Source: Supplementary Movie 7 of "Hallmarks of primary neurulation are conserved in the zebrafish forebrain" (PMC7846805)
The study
The authors use fixed sections and live confocal imaging of zebrafish embryos, about 2-10 somites (roughly 10-14 h after fertilization), to examine how the neural plate of the future forebrain becomes a neural tube and how this compares with other vertebrates.

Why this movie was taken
It is part of the description of the late stage of forebrain neural tube formation, when the left and right neural folds (the edges of the neural plate) are near the midline. A live embryo with membrane-targeted GFP (mGFP, shown in greyscale, outlining cells) is seen from the dorsal side in one panel; no drug or knockdown is mentioned. The methods give 15 s per frame and an optical slice under 0.5 µm for dorsal movies. The printed clock, apparently h:min:s, runs from 03:19:50 to 04:03:39; its zero point is not stated. No scale bar is visible. In the last frame the yellow dashed line probably marks the midline; the magenta and cyan arrowheads mark individual cells or sites, with no key available.

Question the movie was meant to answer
How do cells on the two sides of the midline behave, in shape, position and outline, during this period?

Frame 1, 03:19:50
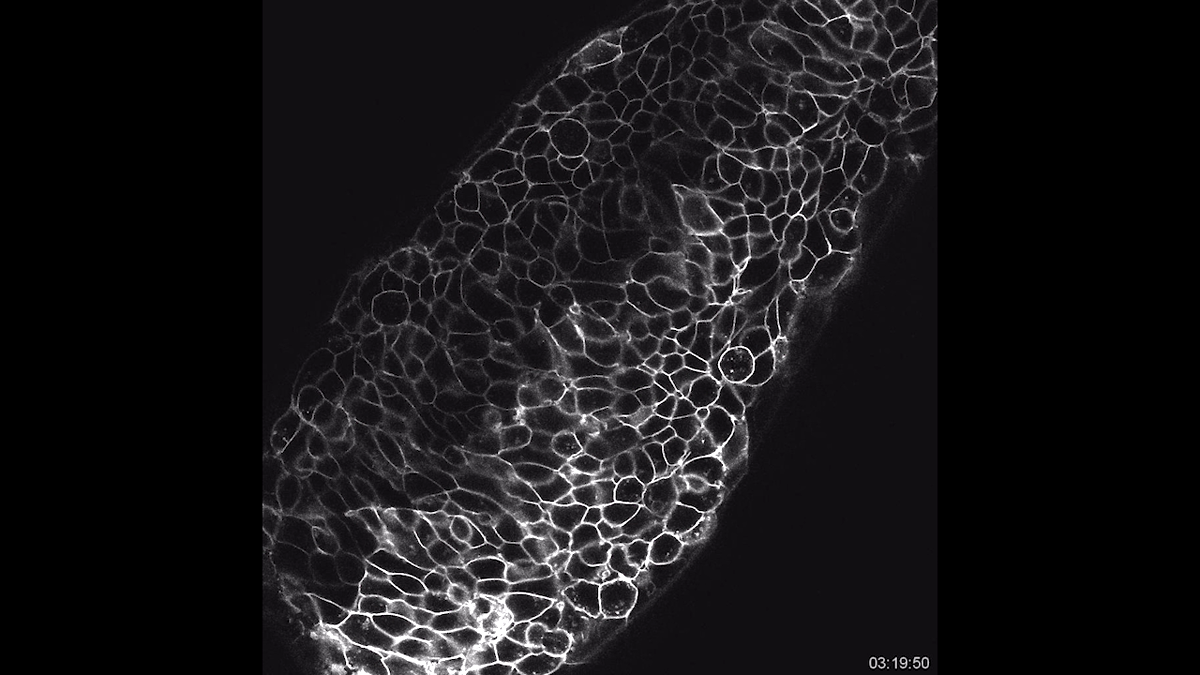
The system is the zebrafish forebrain primordium late in neurulation, when the neural plate, an epithelium of future brain cells, folds up so that its left and right edges approach the midline. In vertebrates generally, cells narrow at their apices and move inward while the folds rise and converge; then the neural cells join across the midline and non-neural ectoderm seals over them. Actomyosin, adhesion and protrusions typically drive these steps, but mGFP labels membranes only, so here they must be inferred from cell outlines. The movie asks how cells on each side change shape, position and contacts as the folds meet.

At this moment the tissue is a continuous but varied sheet. Small polygonal cells pack together along the flanks, while many cells toward the middle are larger or stretched, several lying across the embryo's long axis, as expected if they are being drawn or are reaching toward the midline. The central cells also look dimmer, probably because the optical slice cuts a curved surface at different depths, although uneven mGFP expression could contribute. A few large, round cells are probably in mitosis. No clear seam separates left from right, and one thin slice cannot show whether the folds have joined beneath it.

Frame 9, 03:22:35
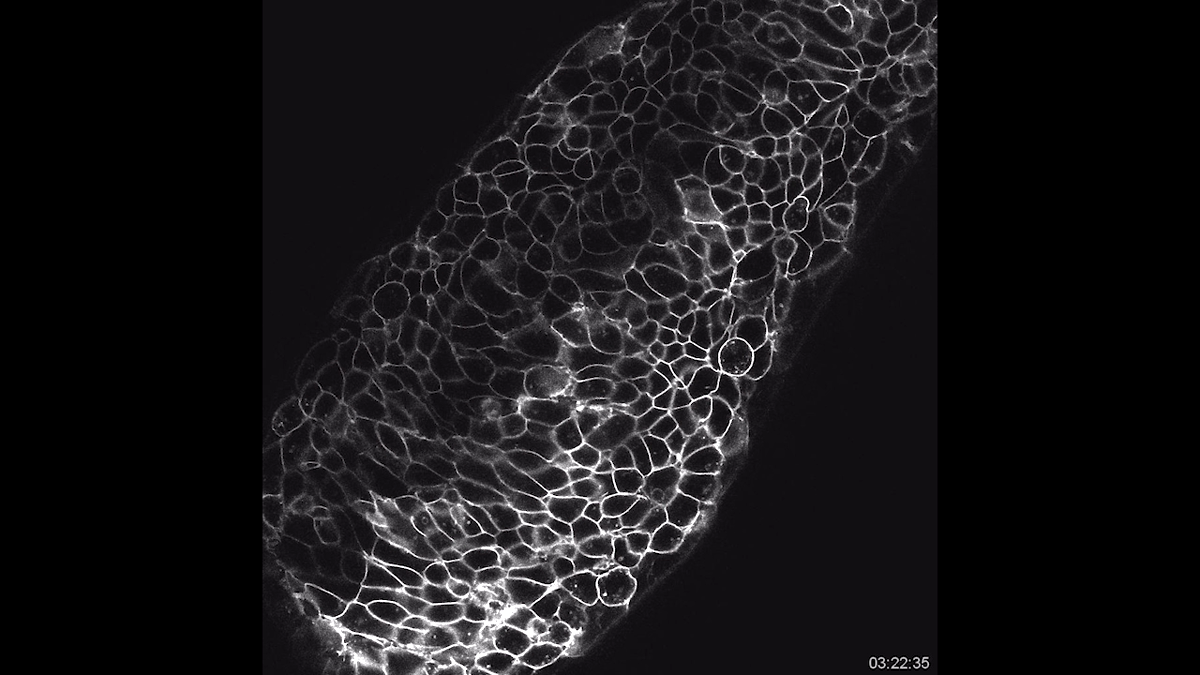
Over these nearly three minutes the tissue remodels locally, without a visible wholesale shift of the flanks toward the midline. The packed cells on the better-labelled flank mostly keep their neighbours, and cells nearer the middle stay stretched across the embryo's axis, so that shape is sustained and not a brief fluctuation. Tension could hold it, but cells may also be reaching: where strongly labelled cells meet weakly labelled ones, one tapered cell end carries a fine mGFP-rich tip over its dim neighbours. The tip shortens by about 03:22 and a short spike stands beside it at 03:22:35, as probing protrusions would, though changing depth could mimic this.

In the central tissue, what looked like two small adjoining profiles gradually gives way to one large, rounded profile with a hazy interior. A cell there is probably rounding up or rising into the slice, since haze is expected where the slice grazes its surface membrane. Just beside it, mGFP forms a straighter, brighter line, perhaps from closely pressed or overlapping membranes.

Two large round flank cells remain undivided, while another disappears from the slice; whether it divided or moved deeper is unclear.

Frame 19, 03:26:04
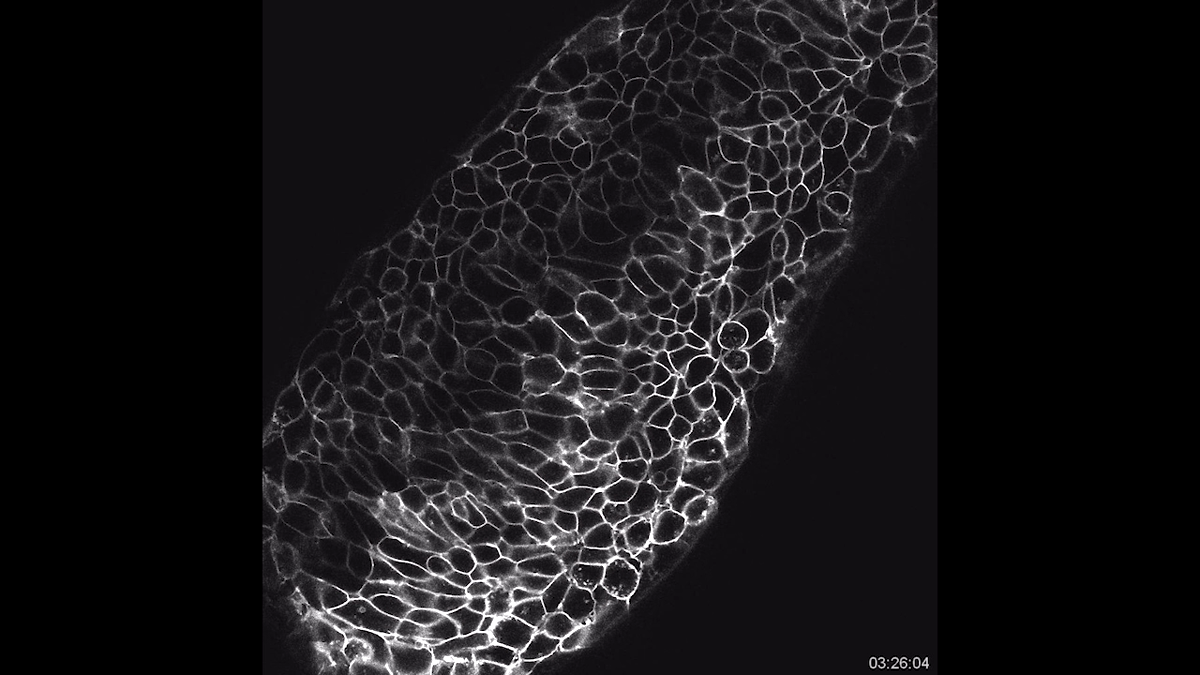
One rounded cell on the better-labelled flank divides while the surrounding sheet stays connected. It elongates, pinches at its waist by about 03:25, and by 03:26:04 is two smaller round cells pressed together, confirming for this cell that rounding meant mitosis. In animal cells generally an actomyosin ring makes such a furrow, but mGFP shows only the membrane. The daughters remain among the flank cells, so division adds cells locally as the tissue reshapes. The other large round cell, nearer the better-labelled end, has still not divided.

Where strongly labelled cells border dim ones near the middle, the tapered cell end lengthens into a process that reaches over its dim neighbours and becomes a blunt finger by 03:26:04. It points toward the dimmer side, so some of these cells are probably extending protrusions and not merely being stretched.

In the central tissue, the hazy profile gains a sharp outline and a dark interior, and a hazy cell farther along the same flank does likewise. Both now seem cut through the cell body, either because they rose or because the tissue shifted in depth, so rounding up is less needed as an explanation. Neighbouring cells stay stretched across the axis, without clear convergence of the flanks.

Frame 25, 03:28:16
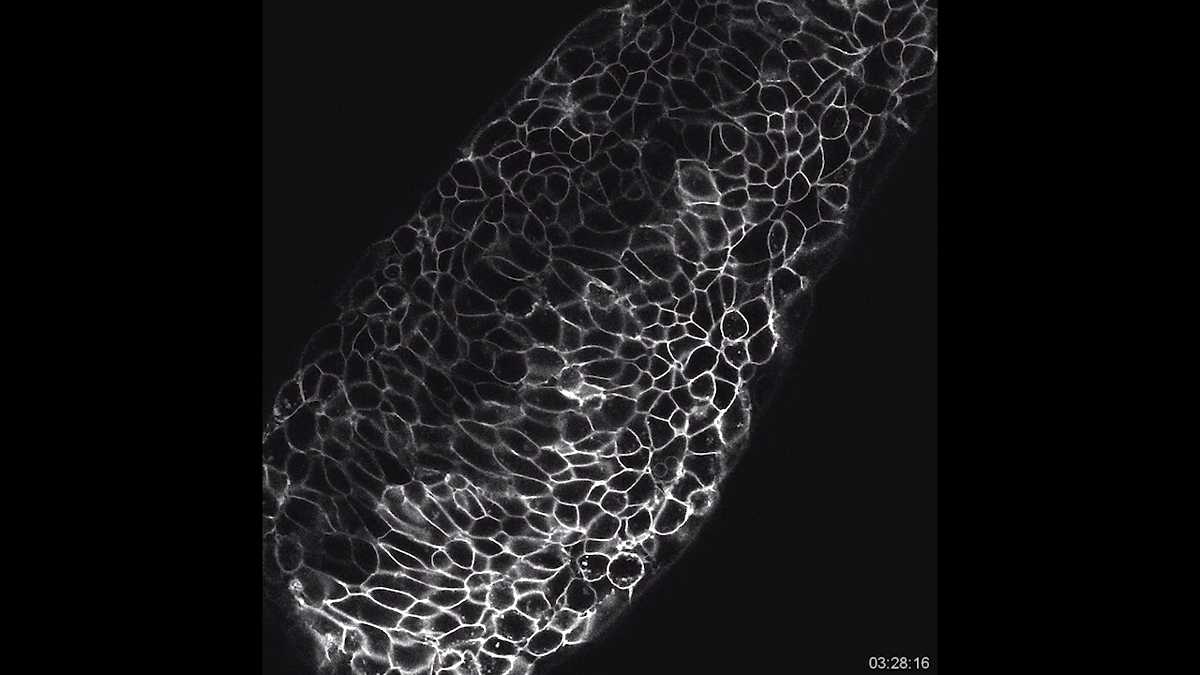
The central tissue keeps remodelling at single-cell scale while the sheet around it holds together. Beside a hazy cell, a small angular profile enlarges over these two minutes into a rounder one, and mGFP brightens along the contact next to it. Membranes there are probably folding, overlapping or pressing together as that cell rises or bulges into the slice; mGFP cannot show whether actomyosin or new adhesion is responsible.

The finger that strongly labelled cells had extended over the dim side fades to haze within a minute, returns as a grainy band by about 03:27:54, and is faint again at 03:28:16. It may be retracting and extending, or slipping in and out of the thin slice.

The central cell that had gained a sharp outline shrinks back to a hazy profile, so part of this turnover is probably tissue moving through the slice, not cells changing shape.

The two daughters stay side by side in the flank, one with a larger profile, perhaps at a different depth. The large round cell still has not divided and carries bright membrane spots, possibly vesicles, so its mitotic identity remains unproven. Cells stay stretched across the axis, and the flanks show no clear convergence.

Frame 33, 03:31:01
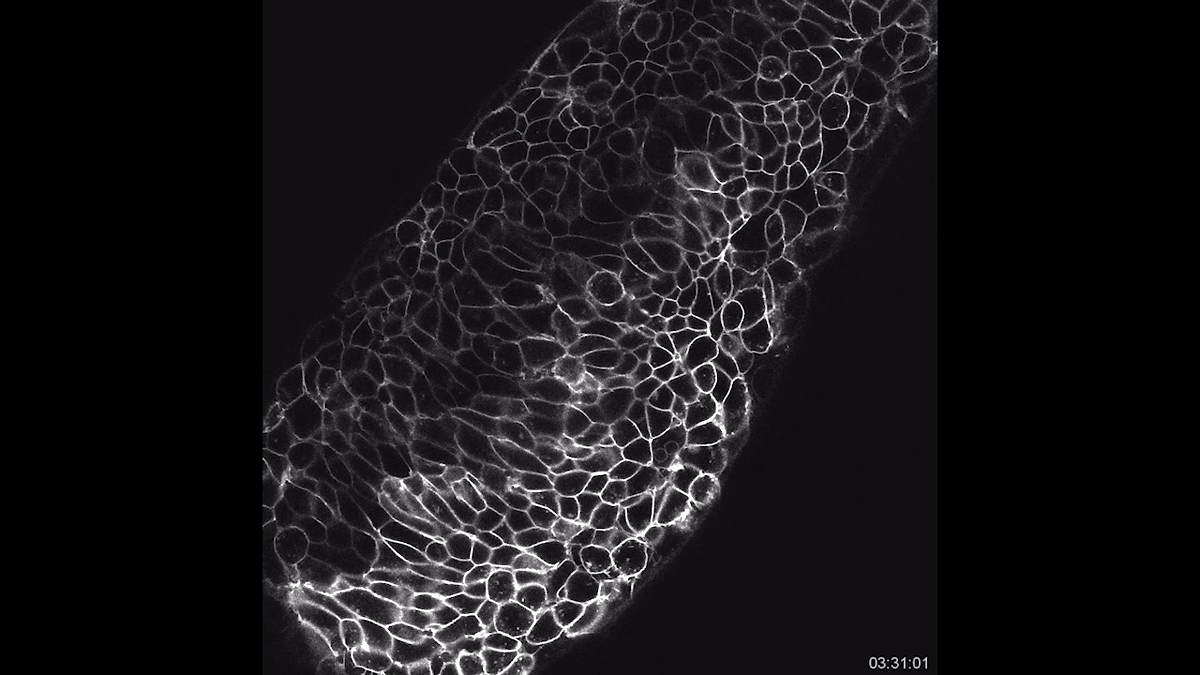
The sheet mostly holds its arrangement over these nearly three minutes, while two rounded cells in the central tissue move in and out of the optical slice. The cell that was hazy at 03:28:16 shows a rounded outline, blurs and becomes irregular, then returns by 03:31:01 as a sharply bounded, nearly circular profile. It is probably being cut closer to its middle now; rounding for mitosis is possible, but no furrow is visible.

The process reaching over the dim side comes back as a sharply outlined taper by about 03:28:38, then fades and is gone by 03:31:01, leaving the strongly labelled cells with a blunt border. This rise and fall over minutes fits a protrusion extending and withdrawing, although depth is not excluded.

Beside the second rounded cell, mGFP at the bright contact weakens, brightens again near 03:29:55, then fades. This weakens my earlier reading of progressive bulging or folding: much of that brightness probably reflects changing depth through a steep or overlapping membrane.

The large spotted flank cell still has not divided, despite staying round throughout. Cells toward the middle remain stretched across the axis without clear flank convergence.

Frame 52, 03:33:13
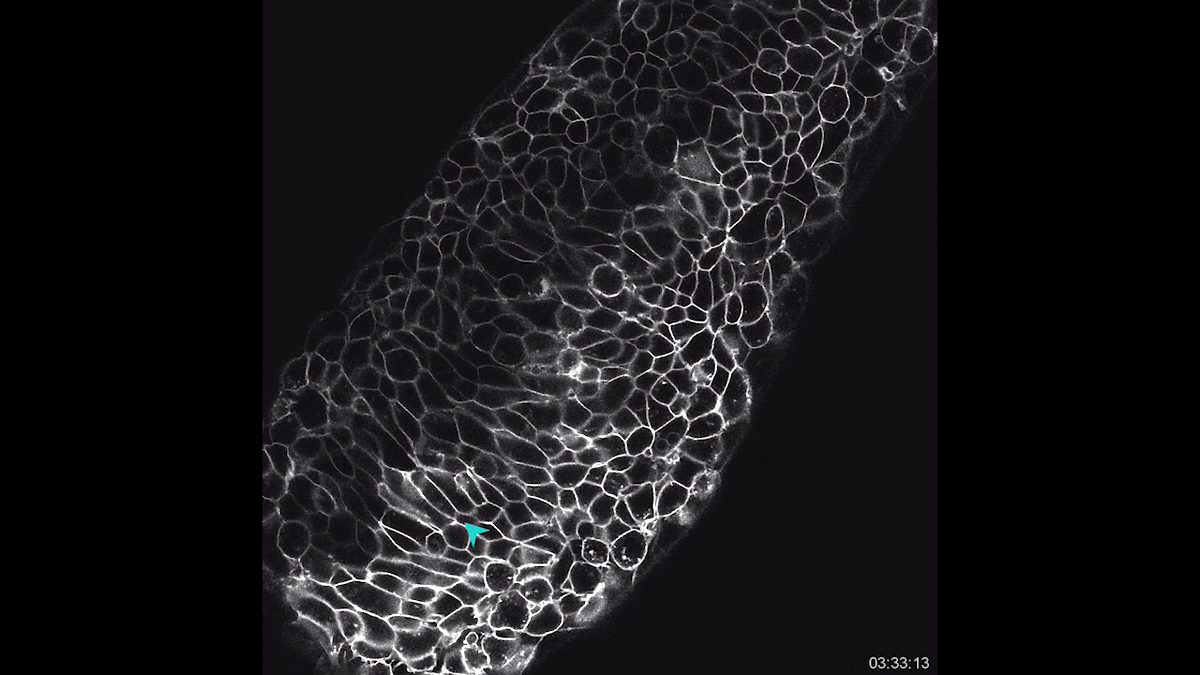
The authors now mark a midline and one cell beside it: a spindle-shaped cell lying across the embryo's axis, its medial tip on the midline and its other end pointing to the flank, where the arrowhead stays. That fits a cell reaching or being drawn toward the midline. It keeps this shape with no clear advance over these two minutes, and its tip barely overlaps the dim cell facing it. Similar neighbours lie roughly parallel, suggesting a shared process.

The line corrects my anatomy: the rounded cells and bright contact I called central lie on the better-labelled side of the midline. The strongly labelled cells near the marked one also end about there, so uneven mGFP expression between the two sides probably explains much of the dimness I attributed to depth. The processes seen earlier therefore reached toward, and probably over, cells of the opposite side. Farther along the midline another ragged, bright patch of membrane changes shape from frame to frame, perhaps a second protrusive site.

The sharply bounded cell near the midline stays round without a furrow. Beside the large spotted flank cell, which remains undivided, a neighbour's profile shrinks and gains bright internal spots, from endocytosis or changing depth. Neither flank clearly converges.

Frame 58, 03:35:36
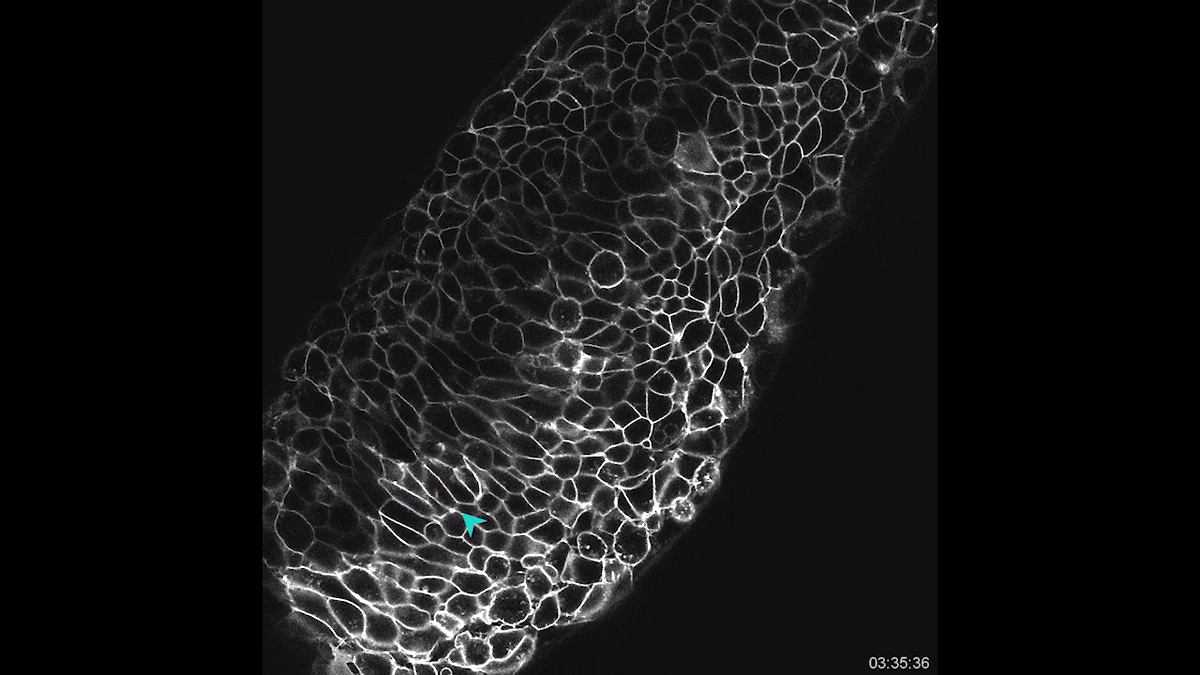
A strongly labelled neural cell at the midline now sends a thin protrusion over the dim side. From about 03:34:19 a spike of mGFP-rich membrane, roughly a third of a spindle's length, grows from the medial end of the marked cell's group, between two dim cells, and persists to 03:35:36. In the zebrafish hindbrain neural plate, surface cells extend actin-rich protrusions mostly toward the midline (PMC12509490), and forebrain neuroectoderm has been reported to send filopodia to the opposite side (PMC10659374); a similar behaviour is likely here, though one slice cannot say whether the marked cell or a close neighbour owns the spike.

The marked cell keeps its spindle shape, with the arrowhead at its lateral end. It drifts together with its neighbours and both flanks, obliquely along the axis and toward the dimmer side, so this drift is not that cell advancing. Hazy mGFP beside it resolves into separate narrow outlines, showing several parallel cells of the same form.

The sharply bounded cell near the midline stays circular and looks slightly larger, which makes mitosis more plausible, and a hazy neighbour becomes a second round profile. Neither has furrowed. The spotted flank cell remains undivided; its smaller neighbour regains a rounder profile with fewer spots, favouring changing depth.

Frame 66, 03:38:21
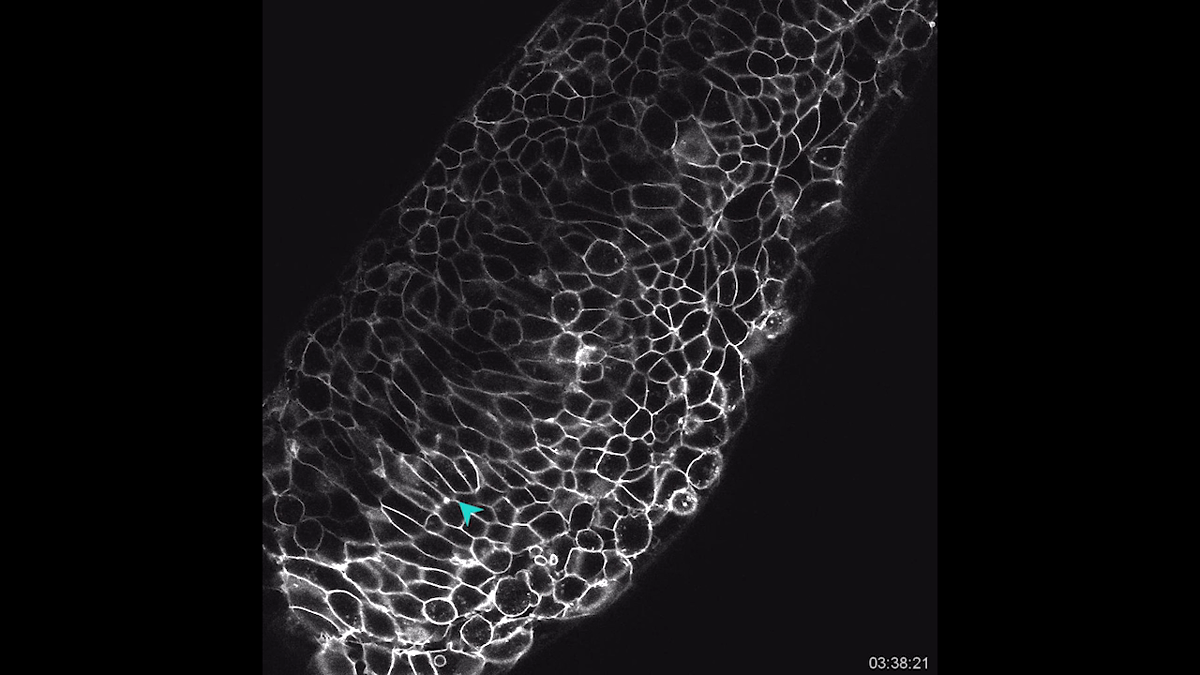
The protrusion beside the marked cell reaches farther over the dim side. By about 03:36:42 a thin bright line, about half a spindle long, runs on from the strongly labelled medial ends between dim cells; by 03:37:15 its edge is ragged, and at 03:38:21 it has shortened to two bright corners. Growth and loss within two minutes fit a filopodium-like process, although part of the line may be the cell contact it follows.

At the opposite, lateral end, by the arrowhead, the marked cell gains a compact mGFP-rich spot where it meets a round cell. This could be membrane crowded at a junction and does not mark an advancing tip. The spindle otherwise drifts with the tissue.

The sharply bounded round cell near the midline becomes slightly angular and its outline dims, still without a furrow, so mitosis remains unproven. The second, grainy one gains a clear outline and dark interior, consistent with my view that it was entering the slice.

Among flank cells near the undivided spotted cell, a patch of irregular membrane appears by 03:35:58 and changes repeatedly, ending as a few tiny rings. These are probably blebs or extruded fragments cut across, perhaps from a dying cell, though no cell's loss can be followed here.

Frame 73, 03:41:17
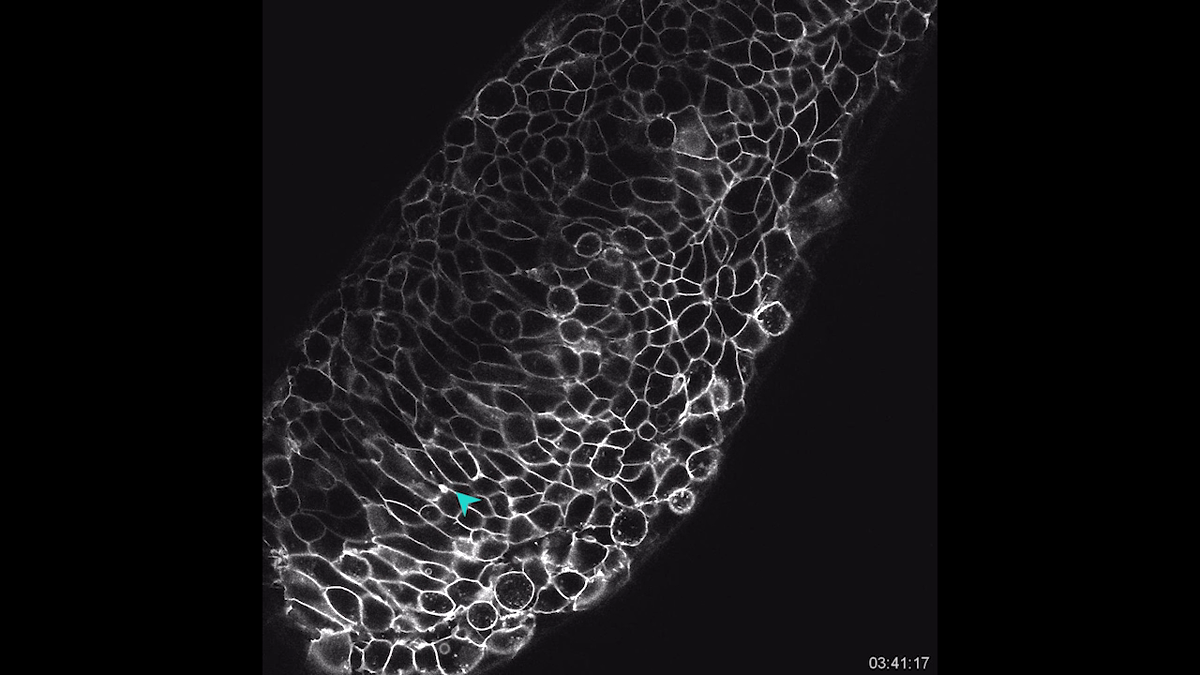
A rounded neural cell near the midline divides, settling the doubt about the larger of the two round profiles I had been following: its rounding was mitotic. It is still one outline at 03:38:43, is waisted by 03:39:16 and is two smaller, touching circles by 03:39:38, so cleavage takes about a minute. The daughters lie roughly across the embryo's axis. One then stays crisp while the other turns hazy, probably because it sits at a different depth. Proliferation therefore continues near the midline as well as in the flank, without visibly disrupting nearby stretched cells.

Next to the marked spindle, a second, hooked spike stands out from a strongly labelled medial end from 03:39:16 to about 03:40:22, then spreads into ragged folds over the dim side, so protrusion there recurs. A dim cell's tapered end meanwhile lies wedged beside the marked cell's medial tip, overlapping it more than at 03:33:13, the first sign that cells of the two sides may be slotting between each other. The spot at the marked cell's lateral end dims and broadens, probably a changing junction.

The tiny membrane rings in the flank cluster, scatter and leave the slice, consistent with loose fragments. The large spotted cell remains undivided.

